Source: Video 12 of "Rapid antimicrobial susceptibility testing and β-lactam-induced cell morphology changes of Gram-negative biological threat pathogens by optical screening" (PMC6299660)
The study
The authors incubate Gram-negative biothreat bacteria (Yersinia pestis, Burkholderia pseudomallei, Burkholderia mallei) in broth in 96-well plates, with or without antibiotics, and image the wells over time in an automated instrument (oCelloScope) to test drug susceptibility and look at the cells.

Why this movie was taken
It shows B. mallei KC1092, a wild-type strain isolated from a mule, at 35 °C in broth with 8 µg/ml imipenem, a β-lactam antibiotic; this dose is two-fold above the standard breakpoint for susceptibility. Right: greyscale, label-free image of one well; no fluorescent marker. Left: instrument plot for well E3 of the normalized SESA value (total bacterial surface area, detected by contrast against the background) against elapsed time (hh:mm). The plot runs from 00:00 to a little over 12 h, with points about 10 min apart (the methods state 20 min). No scale bar. The paper does not identify the large blurred dark patches.

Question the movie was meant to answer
What happens to the number and shape of the bacteria, and to the measured surface area, over time in imipenem?

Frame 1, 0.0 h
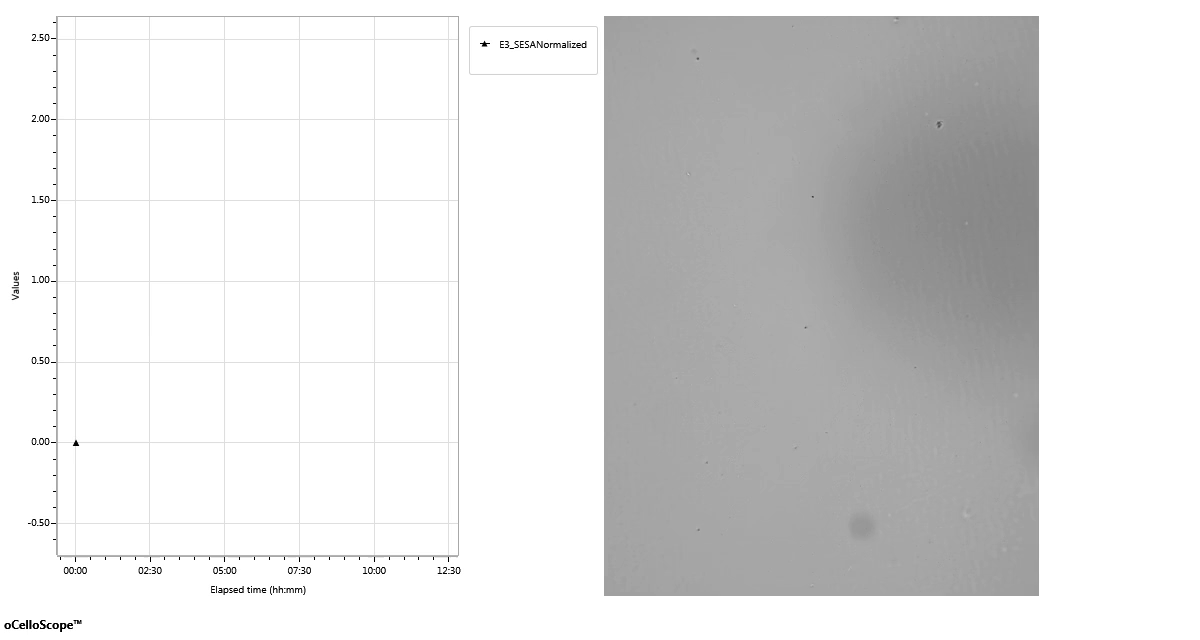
*Burkholderia mallei*, the agent of glanders, is a non-motile Gram-negative rod, so any change in where cells lie should come from growth, settling or drift rather than swimming. In broth at 35 °C, each cell normally elongates by inserting new peptidoglycan into its wall, then builds a septum and divides, so bacterial surface area climbs with biomass. Imipenem crosses the outer membrane and acylates the penicillin-binding proteins that cross-link this wall. In other Gram-negative rods, blocking the elongation enzyme PBP2 makes cells round up, blocking the septal enzyme PBP3 produces filaments, and continued wall damage ends in lysis. The experiment asks which of these outcomes, if any, this mule isolate shows at 8 µg/ml, and whether surface area reports it faithfully, since swelling or filamentation can raise area without division.

At the start, the population is sparse and has had little time to respond: only faint, tiny particles are scattered through the well, too small here to judge cell shape, and some of the darker specks may be debris. Normalized SESA is 0, the baseline. The broad blurred patches are unidentified and much larger than single bacteria, so I would not count them as growth.

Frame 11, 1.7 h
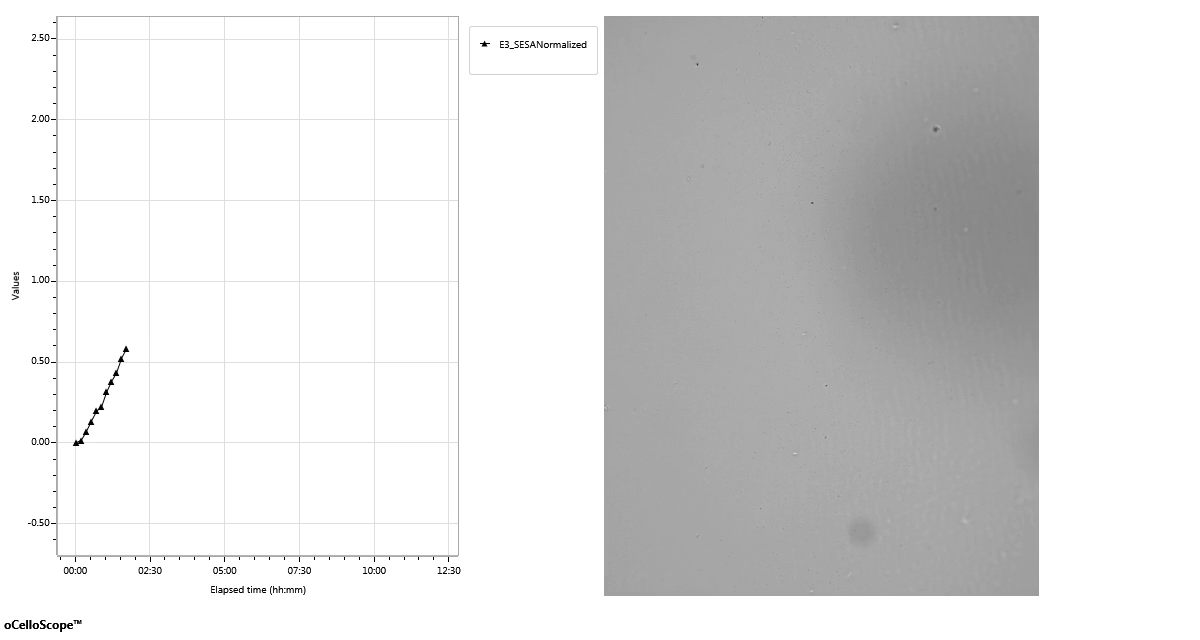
The bacteria become visibly more numerous in the imaged layer despite imipenem. Tiny dark particles, close to single-cell size, go from about 115 at the start to about 500, mostly where the contrast is best, and normalized SESA rises with them from 0 to about 0.58, almost steadily after the first 10 min. Each particle stays tiny: no filaments or swollen forms appear. Most of the newcomers change place between successive frames, so they are probably loose cells drifting or jostled in the broth rather than attached ones.

Three processes could fill the layer. Non-motile cells may be settling into it, which adds area without biomass. Cells may be enlarging just enough to cross the detection limit, because β-lactams block wall cross-linking while protein and membrane synthesis continue. Some may still be dividing before enough PBPs are acylated. A focus change is unlikely to be the main cause, since dark specks present from early on keep roughly the same contrast. The rise therefore cannot be read as resistance. In this study's untreated *B. mallei* well, a value near 2 goes with a field packed with cells, which suggests a roughly logarithmic scale; 0.58 would then mean about three to four times the starting area, not a 58% gain.

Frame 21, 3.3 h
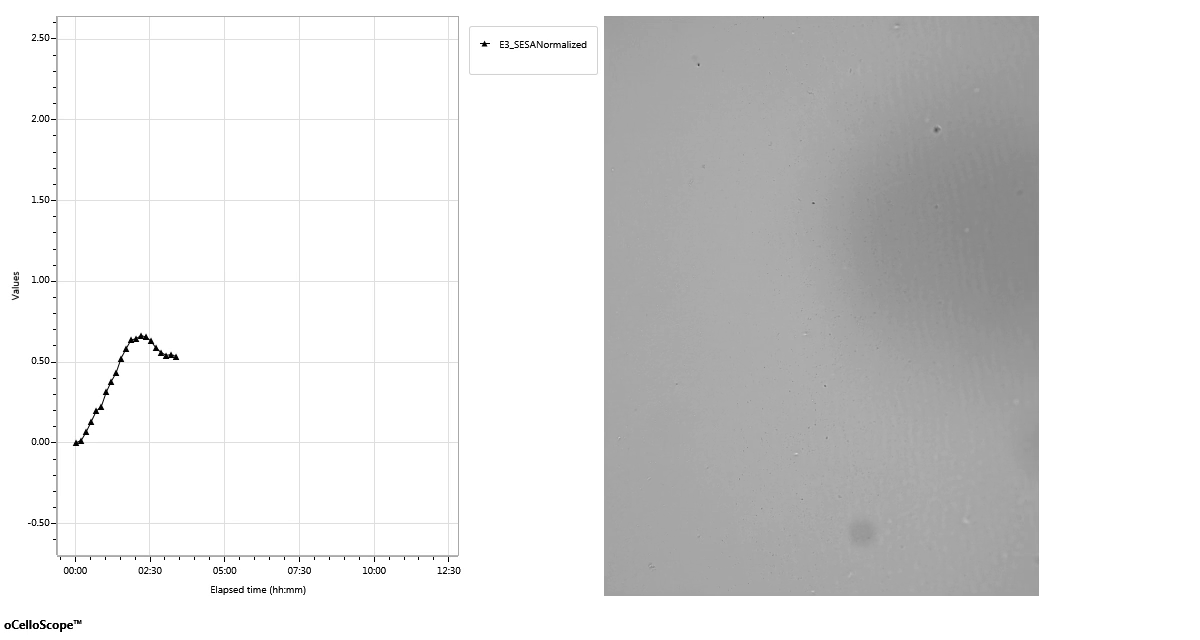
The population peaks and then starts to shrink. The field fills with roughly 700 fine dark particles as SESA slows and peaks near 0.66 at about 2.2 h, six times the number first detected; by 3.3 h about 570 remain, and SESA has dropped to about 0.54 by 3.0 h and nearly levelled at 0.53. The isolate is therefore not in sustained growth, which would have kept both rising.

Settling alone would give a plateau, so the fall needs cells to leave the detected pool. Lysis is the likeliest route: with PBPs acylated, growing cells keep cutting their wall without properly cross-linking it, until turgor breaks the weak spots, and a lysed cell loses the dense cytoplasm that gives it contrast. In the related *B. pseudomallei*, 8 µg/ml imipenem produced spheroplasts and then lysis beginning at about 3 to 6 h (PMC7364477), similar to or slightly later than the fall here. General defocus is unlikely, because fixed debris stays sharp while the small particles vanish, but no cell is seen bursting, and clumping or movement out of the layer could contribute. The levelling may mean the most vulnerable cells went first, but it is too brief to be sure.

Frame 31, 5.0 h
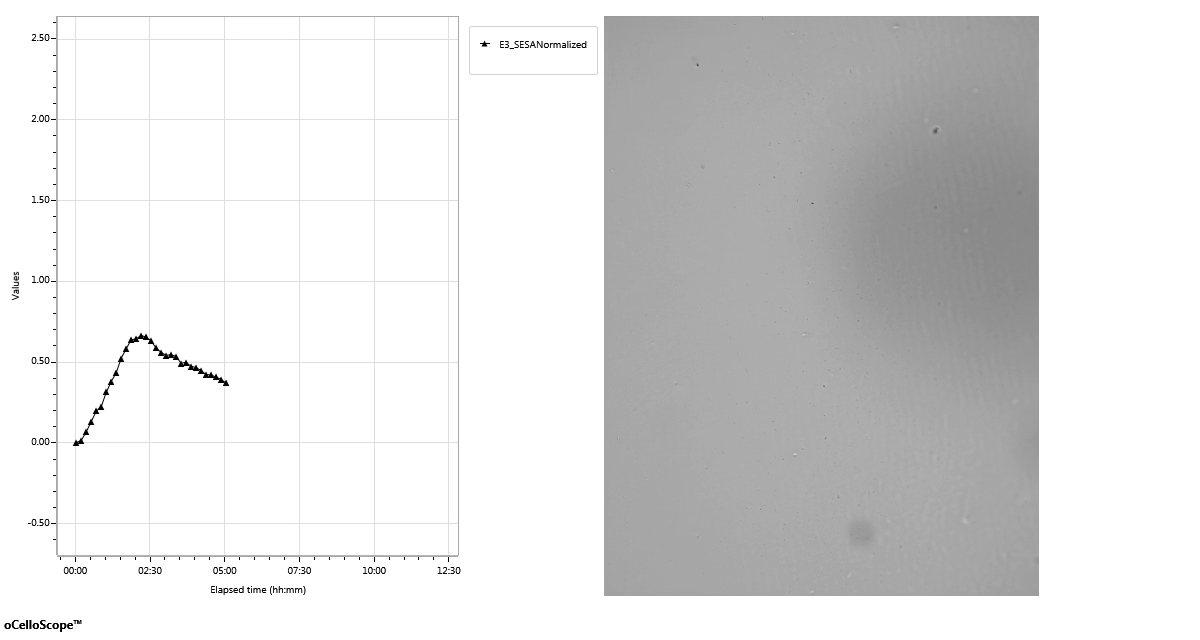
The population keeps losing cells from view, so net growth has not resumed under imipenem. The fine dark particles fall from about 570 to about 390, and SESA falls almost steadily from about 0.53 to 0.37, slower than the first drop after the peak (roughly 0.1 per hour against 0.15). The levelling I noted at 3.3 h was only a brief pause, so it is no evidence for a surviving tolerant fraction.

The loss falls mainly on the loose cells: about half of the particles now keep their place from one frame to the next, against about a fifth at the peak. A gradual decline fits cells failing one by one. β-lactams kill mainly cells that are building wall, so differences in growth rate and division stage would probably stagger lysis over hours, and ghosts losing their remaining contents and contrast could add to the slope. Fixed specks stay sharp, which argues against a general focus drift, but loose cells sinking or moving out of the focal layer remain possible, because no individual lysis is resolved. No filaments appear.

More particles are still detected than at the start, but that need not mean more living cells: early settling or enlargement may have brought them into view, and dead cells may still count.

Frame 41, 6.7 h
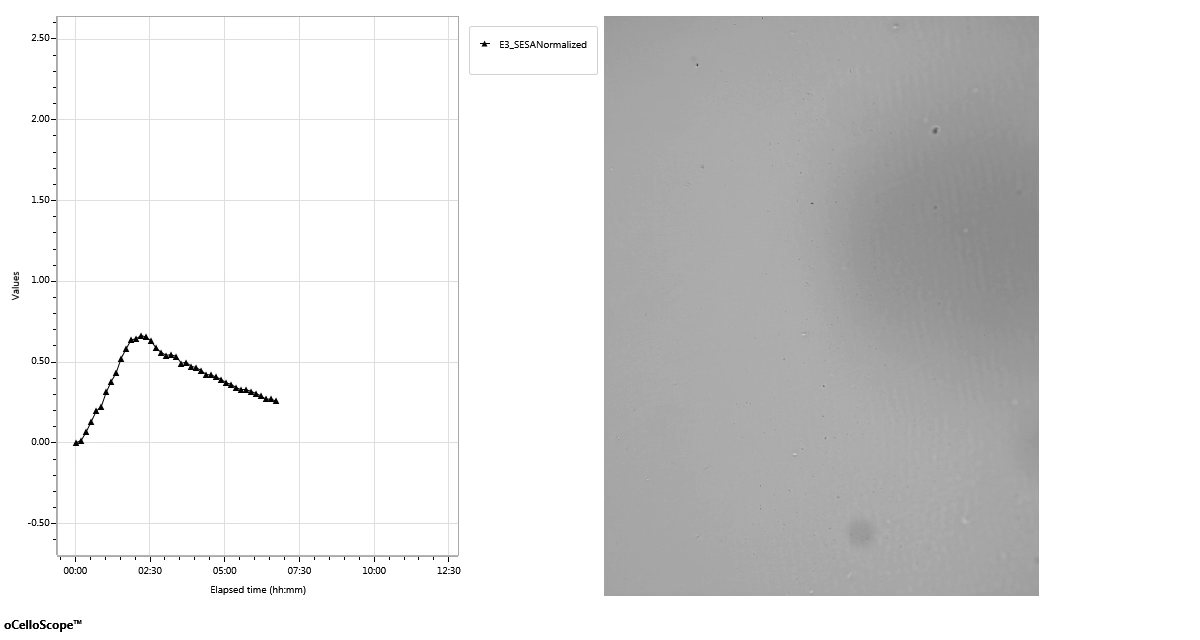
The population is still losing cells from view, but more slowly: detectable particles fall from about 390 to about 295, and SESA from about 0.37 to 0.26, roughly 0.065 per hour against 0.1 before, with no upturn. The loss is concentrated in the loose pool. The particles that shift between frames roughly halve, as they did in the interval before, while most of the others hold their places. That would fit mobile cells failing at a fairly constant chance per hour on top of a stable background of debris or attached, inert cells. It is only suggestive, because ghosts fading or cells leaving the focal layer could give the same course.

The absence of regrowth is informative: resistant cells should have multiplied through this period, as those in this study's untreated *B. mallei* well did. Imipenem slowly degrades in warm solution, but in concentrated aqueous solution at 37 °C it kept clear antibacterial activity for at least 18 h (PMC13406044), so the drug was probably still acting here, although stability at 8 µg/ml in broth may differ. No filaments or bursting are resolved.

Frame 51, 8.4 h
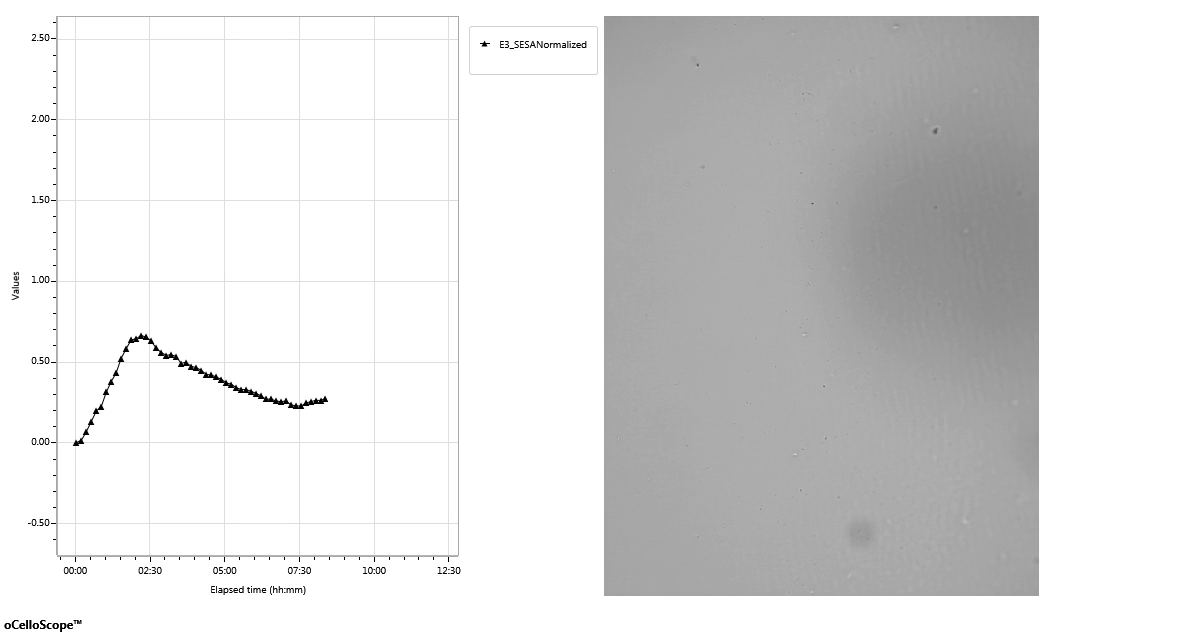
The population's net loss has nearly stopped. SESA slips from about 0.26 to a minimum near 0.23 at about 7.4 h, then creeps back to about 0.27 by 8.4 h, while the number of detectable particles settles at about 270 to 280. The rise in SESA is small, but it runs through several successive points. The loose pool is no longer halving, so the loss at a constant chance per hour that I suggested at 6.7 h no longer describes it.

Lysis may simply have run low on vulnerable cells, leaving debris, ghosts and non-growing cells as a floor. The small rise comes without a matching gain in particles, so dividing survivors are not its likely source; slight enlargement of a few cells, clumping or a small detection change would fit better. Regrowth should also accelerate as cells double, whereas this rise is slow and not steepening. About 70% of the particles now keep their places from frame to frame, and no crowding or filaments appear, so recovery is possible but not shown.

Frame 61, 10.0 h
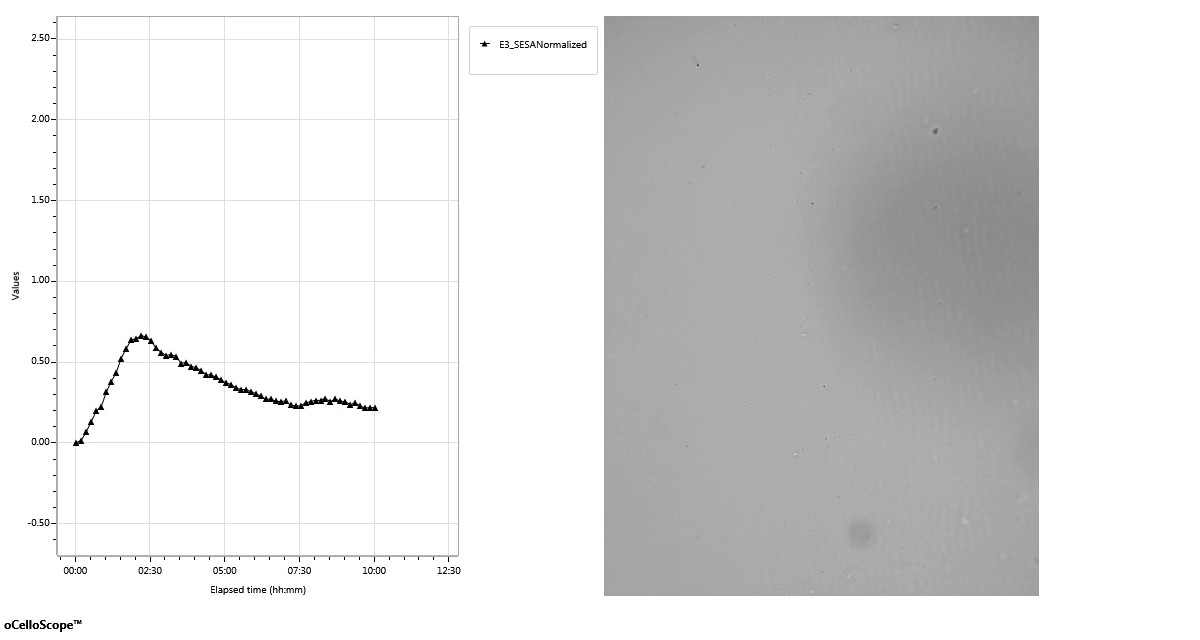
The small recovery in detectable area did not last, so the population shows no sustained regrowth. SESA hovers around 0.26 to 0.28 until about 8.9 h, then slips to about 0.22 by 9.7 h and holds there, marginally below the earlier minimum of 0.23. The number of detectable particles drifts down from about 280 to about 240 over the same period, with no new generation of small particles. This weakens the idea I left open at 8.4 h that survivors were recovering: dividing cells should have raised both number and area ever faster. A brief enlargement of a few cells followed by lysis could give such a bump, but so could clumping or a small detection change, and the field does not distinguish these.

Since about 7.4 h the plotted value has stayed within roughly 0.05, so most of the loss is over. The remaining signal probably comes from debris, ghosts and non-growing cells: around three-quarters or more of the particles keep their places between frames, and no filaments or crowding appear. Area alone cannot say whether any of these cells are still viable.

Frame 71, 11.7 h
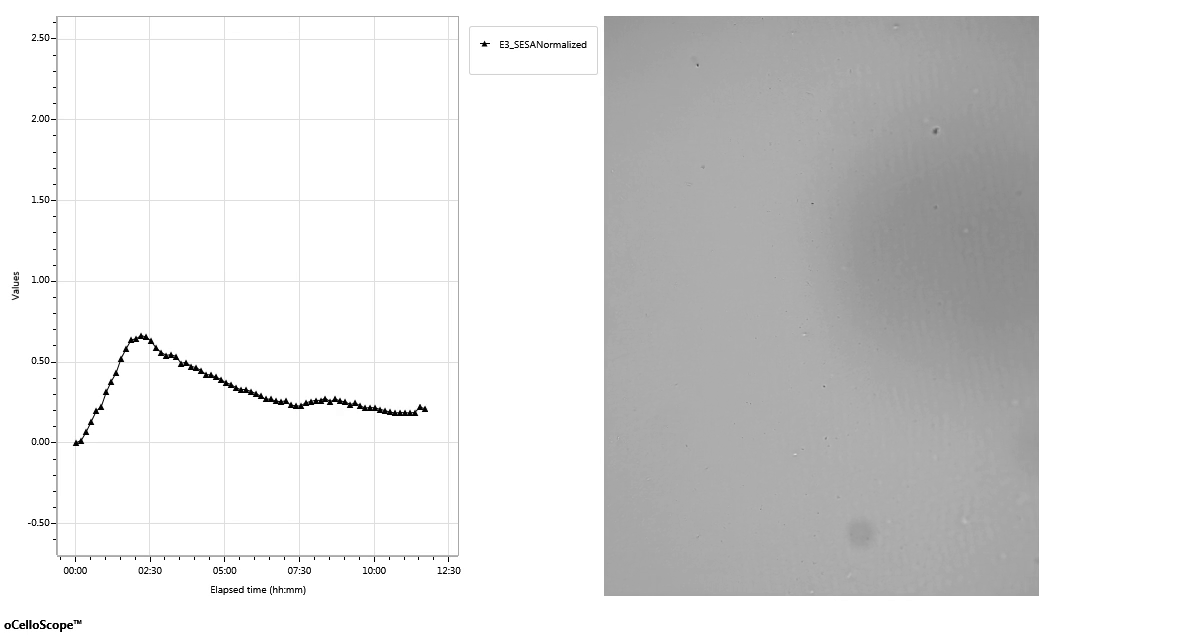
The population shows no regrowth, and its remaining detectable area shrinks slightly further before levelling: SESA eases from about 0.22 at 10.0 h to 0.19 by 10.7 h, the lowest since the early rise, and stays there until about 11.4 h. The hold I noted at 0.22 was therefore a pause, not the floor. Late lysis of a few cells or fading of ghosts could account for this small loss; the number of visible particles barely changes, at about 230 to 250.

The value then jumps to about 0.22 within one 10-min step and slips to 0.21. Dividing cells would raise area progressively, and no gain in visible particles accompanies the jump, so a detection change or something entering the analysed area outside this view is more likely, although two points cannot settle it. The field gains no crowding or filaments, and persistent specks stay put. Growth therefore remains suppressed, consistent with susceptibility at this dose, but killing is unproven: surviving non-growing cells would look the same, and only regrowth in drug-free medium could reveal them.

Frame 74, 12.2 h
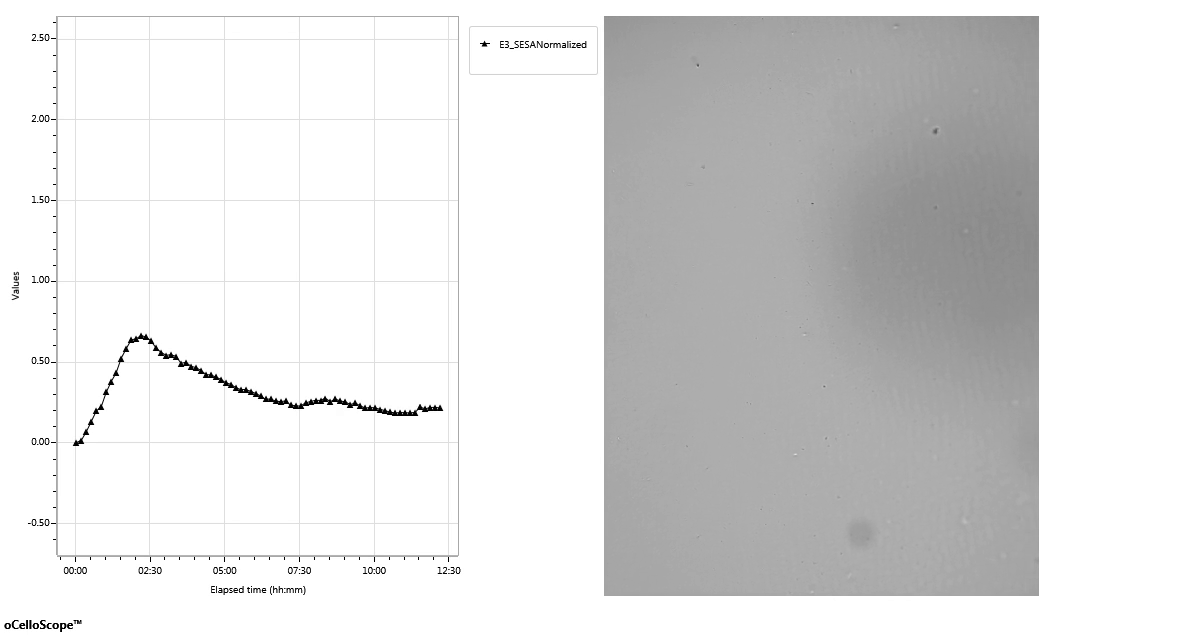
The population does not visibly change: SESA holds at about 0.21 to 0.22 to the end of the recording, and about 220 particles remain, most of them fixed in place. The flat stretch after the step near 11.5 h strengthens the view that the step was not growth, since dividing cells would have kept adding area and particles. Because the new level persists, it was also more than one noisy reading; a small lasting shift in detection would fit.

Over 12 h, then, the detectable bacteria rose about sixfold in number in a little over 2 h, to roughly 700 particles, fell back to about a third of that peak, and never entered sustained growth. This fits a susceptible isolate whose cells briefly enter view by settling, enlarging or dividing and then gradually lyse as wall cross-linking fails, although lysis itself was never seen. Long filaments like those *B. mallei* NCTC 10260 forms in this study's ceftazidime well are absent. Cells also never become the conspicuous large dark bodies seen in the study's *B. pseudomallei* well with amoxicillin-clavulanate, though brief rounding or modest swelling would be too small to resolve here. The residual signal does not reveal whether any cells are alive.

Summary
*Burkholderia mallei* rods grow by inserting and cross-linking new wall peptidoglycan. Imipenem acylates the penicillin-binding proteins that make those cross-links, so cells that keep growing weaken their own walls. Here few bacteria were detectable at first, but tiny, mostly loose particles filled the layer, from about 115 to about 700 by 2.2 h, as SESA rose from 0 to about 0.66. Settling of these non-motile cells, enlargement past the detection limit, or a few last divisions could each explain this. The population then shrank, first quickly and then more slowly, to about 270 particles and SESA 0.23 at 7.4 h. The loose cells were lost while fixed specks stayed sharp. Staggered lysis as wall cross-linking failed is the likeliest cause, but no cell was seen to burst. A small rise in SESA to about 0.27 between 7.4 and 8.9 h brought no new particles and faded, and SESA fell to 0.19 by 10.7 h. After a small step near 11.5 h it stayed at 0.21–0.22 until 12.2 h, with about 220 mostly fixed particles left. Sustained growth did not occur.

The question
The movie largely answers number and area, and partly answers shape. Detectable bacteria rise about sixfold in a little over 2 h and fall to about a third of that peak by 12.2 h. SESA follows the same course, from 0 to 0.66 to about 0.21; its scale looks roughly logarithmic, so these values are not percentages. The counts include debris and miss faint cells. Filaments did not form: *B. mallei* NCTC 10260 in this study's ceftazidime well shows them plainly, and this field has none. Marked, lasting swelling is also unlikely, but brief rounding is too small to judge. The result fits susceptibility at 8 µg/ml, without proving that the cells died.

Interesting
1. Detectable bacteria increase sixfold in 2 h despite the drug. Fixed specks keep their contrast, so focus alone does not explain it. Cells may settle, enlarge past the detection limit or complete divisions; I cannot choose between these. Killed cells and an untreated well of this strain, imaged through depth, would separate them.

2. Loose cells disappear progressively from 2.2 to about 7 h while fixed specks stay. Cells may lyse at different times because they differ in growth rate or division stage. I am moderately confident in lysis, since *B. pseudomallei* forms spheroplasts and lyses in imipenem (PMC7364477), but less so in the cause of the spread; ghosts fading or cells leaving the layer could contribute. High-magnification imaging with propidium iodide, alongside colony counts, would test it.

3. A residue remains to 12.2 h without regrowth, and SESA bumps briefly after 7.4 h without new particles. The residue is mostly fixed in place, so debris, ghosts or attached non-growing cells are likely, and the bump could be slight enlargement or a detection change. My confidence is low. Plating washed cells in drug-free medium and measuring remaining imipenem would show whether survivors exist and whether the drug still restrains them.

